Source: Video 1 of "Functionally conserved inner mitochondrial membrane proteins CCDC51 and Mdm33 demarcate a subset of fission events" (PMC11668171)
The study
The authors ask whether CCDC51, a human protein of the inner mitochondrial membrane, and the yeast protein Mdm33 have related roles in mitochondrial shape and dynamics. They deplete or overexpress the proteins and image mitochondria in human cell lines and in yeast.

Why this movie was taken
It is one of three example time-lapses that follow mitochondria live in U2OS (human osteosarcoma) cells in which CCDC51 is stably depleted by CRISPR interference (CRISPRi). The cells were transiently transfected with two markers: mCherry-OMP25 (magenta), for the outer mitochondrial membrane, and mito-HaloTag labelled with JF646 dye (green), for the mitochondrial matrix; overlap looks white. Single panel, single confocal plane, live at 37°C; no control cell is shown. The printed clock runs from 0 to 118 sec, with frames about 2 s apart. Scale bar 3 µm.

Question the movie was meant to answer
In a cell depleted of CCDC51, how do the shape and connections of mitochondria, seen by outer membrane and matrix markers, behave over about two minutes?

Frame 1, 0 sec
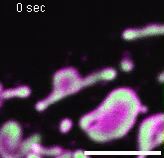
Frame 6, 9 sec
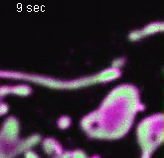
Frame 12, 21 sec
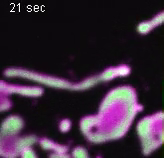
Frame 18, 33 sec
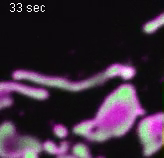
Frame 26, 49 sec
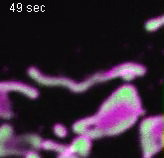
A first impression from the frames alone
Several mitochondria hold a matrix rim around a matrix-poor centre under continuous outer membrane. Seen: at least four bodies have mito-HaloTag concentrated in a rim while mCherry-OMP25 covers rim and centre alike. The large body keeps this layout through two minutes of stretching, bending, docking and release. Known: loss of yeast Mdm33 gives rings and hollow spheres enclosing cytoplasm, and an open ring should lack both markers in its hole. Inference: these are probably thin sheets or bowls with little matrix between the membranes. An alternative is an inner membrane withdrawn from part of the outer membrane envelope, so that the matrix occupies only the rim. That would be a separation of the two membranes rather than flattening, and these two markers cannot tell them apart. There is no control cell, so a link to CCDC51 is unproven.

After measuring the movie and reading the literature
Flat mitochondria with a matrix rim, already reported
In human cells lacking the protein CCDC51, some wide mitochondria collect their inner contents at the edge while the outer membrane covers the whole body; the pattern in this movie is real, but the source paper already describes it and shows an inner membrane marker also filling the centre.

Said first: neither the 3D shape of these mitochondria nor their inner membrane was imaged in this movie, so the thin-sheet reading is an inference supported by other cells in the paper.

The first reader saw mitochondria with matrix in a rim and outer membrane marker over rim and centre alike. That is there. In the large body the centre holds on average 0.29 of the rim matrix signal while OMP25 is level at 1.01, in 61 of 61 frames. With a fixed rule, 77 of 82 uncropped wide body-frames pass in this movie, 19 of 20 in Video 2 and 60 of 61 in Video 3. Cropped bodies are much less consistent: 100 of 160, 28 of 137 and 35 of 43. The claim therefore covers the uncropped bodies, not every large mitochondrion, and the left-edge examples are not confirmed. Display effects are excluded: nothing is saturated or clipped, tubules in the same frames carry both markers, and a notch in the large body loses both signals, as an opening should.

The best reading is a flattened, double-membraned disc with little matrix between its faces and a tubule-like rim. The rival, an inner membrane withdrawn from the outer envelope, cannot be excluded from these two markers. The paper adds the third: TIMM50-GFP fills the centre of both depleted examples in Fig. 1E where mito-HaloTag is a ring. Evidence the other way is Fig. 2D, where TIMM50 is dimmer in the middle; I infer fewer cristae there. Shallow bowls also remain possible, since the EM shows internal double-membrane rings.

The source paper states the finding in words: membranes that 'encapsulated the nonuniform matrix marker'. It prints this movie in Fig. S1E, with the rims visible, shows a tubular control cell with the same markers, and rescues the lamellar shape with GFP-CCDC51. Similar geometry is known from uncoupled mammalian mitochondria, discs and vases with ~50 nm of matrix, from Arabidopsis sheets and from yeast mdm33. Only the numbers are new.

What remains is one event: the upper disc appears between frames 32 and 33, about 2 s. It could be opening, fusion or a tilting disc. OMP25 was brighter in frames 21-25 but had fallen before the disc appeared, so tilt is not favoured. The finding is real, reasonably read and already published by the authors.

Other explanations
1) Bowl or vase enclosing cytoplasm, about 13%, and a curved thin sheet would be a mixture. For: yeast mdm33 hollow spheres, internal rings by EM, vases after CCCP. Against: a large vase cut at mid-height should show a dim OMP25 centre, but it is 1.01 in the large body, 61 of 61 frames. A shallow bowl would pass.
2) Inner membrane withdrawn from the outer envelope, about 6%. For: these two markers cannot exclude it; TIMM50 is dimmer centrally in Fig. 2D. Against: TIMM50 fills the centre in 2 of 2 depleted examples in Fig. 1E, and Pam17 likewise in flattened yeast mitochondria. Those are different bodies.
3) Out-of-focus membrane over an open ring, bleed-through or display clipping, about 1%. Against: openings lose both channels, range unsaturated and unclipped, layout stays through movement.
4) Marker overexpression makes the shape: low. Fig. 1E control cell with the same three markers is tubular; MitoTracker-only depleted cells also show edge-concentrated lamellae. One control cell is shown.

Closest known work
PMC11668171 (source; passages and figures opened): nearest, same cells, markers and finding, plus an IMM marker and control. Left as new here: only the centre/rim numbers.
PMC5762872 (opened): mammalian mitochondria after CCCP look like rings, but volume EM shows erythrocyte-like discs and vases with matrix ~50 nm thick; same geometry, different cause.
PMC9010340 (opened): Arabidopsis sheets of outer and inner membrane with little matrix and no cristae, seen as matrix-GFP donuts; same architecture, different organism.
PMC4680886 (opened): yeast mdm33 hollow spheres, swollen parts with cristae and extended parts devoid of them; orthologous mutant.
PMC10998583 (opened): force pulls out matrix-free outer membrane tubules (18.95% of tubulations in COS-7); precedent for the decoupling rival, but tubules, not discs.
PMC10794173 (listing only): cristae remodelling in Mitok knockout muscle.

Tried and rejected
Bleed-through, saturation, clipping: rejected. Matrix slowly refilling the centre (0.25 in the first ten frames, 0.33 in the last ten): not claimed, as bodies touch and segmentation changes. Left- and bottom-edge bodies as examples: dropped, only 100 of 160 cropped body-frames pass. Summed signal when the disc forms (R +17%, G +7%): inconclusive in one plane with a moving contact.

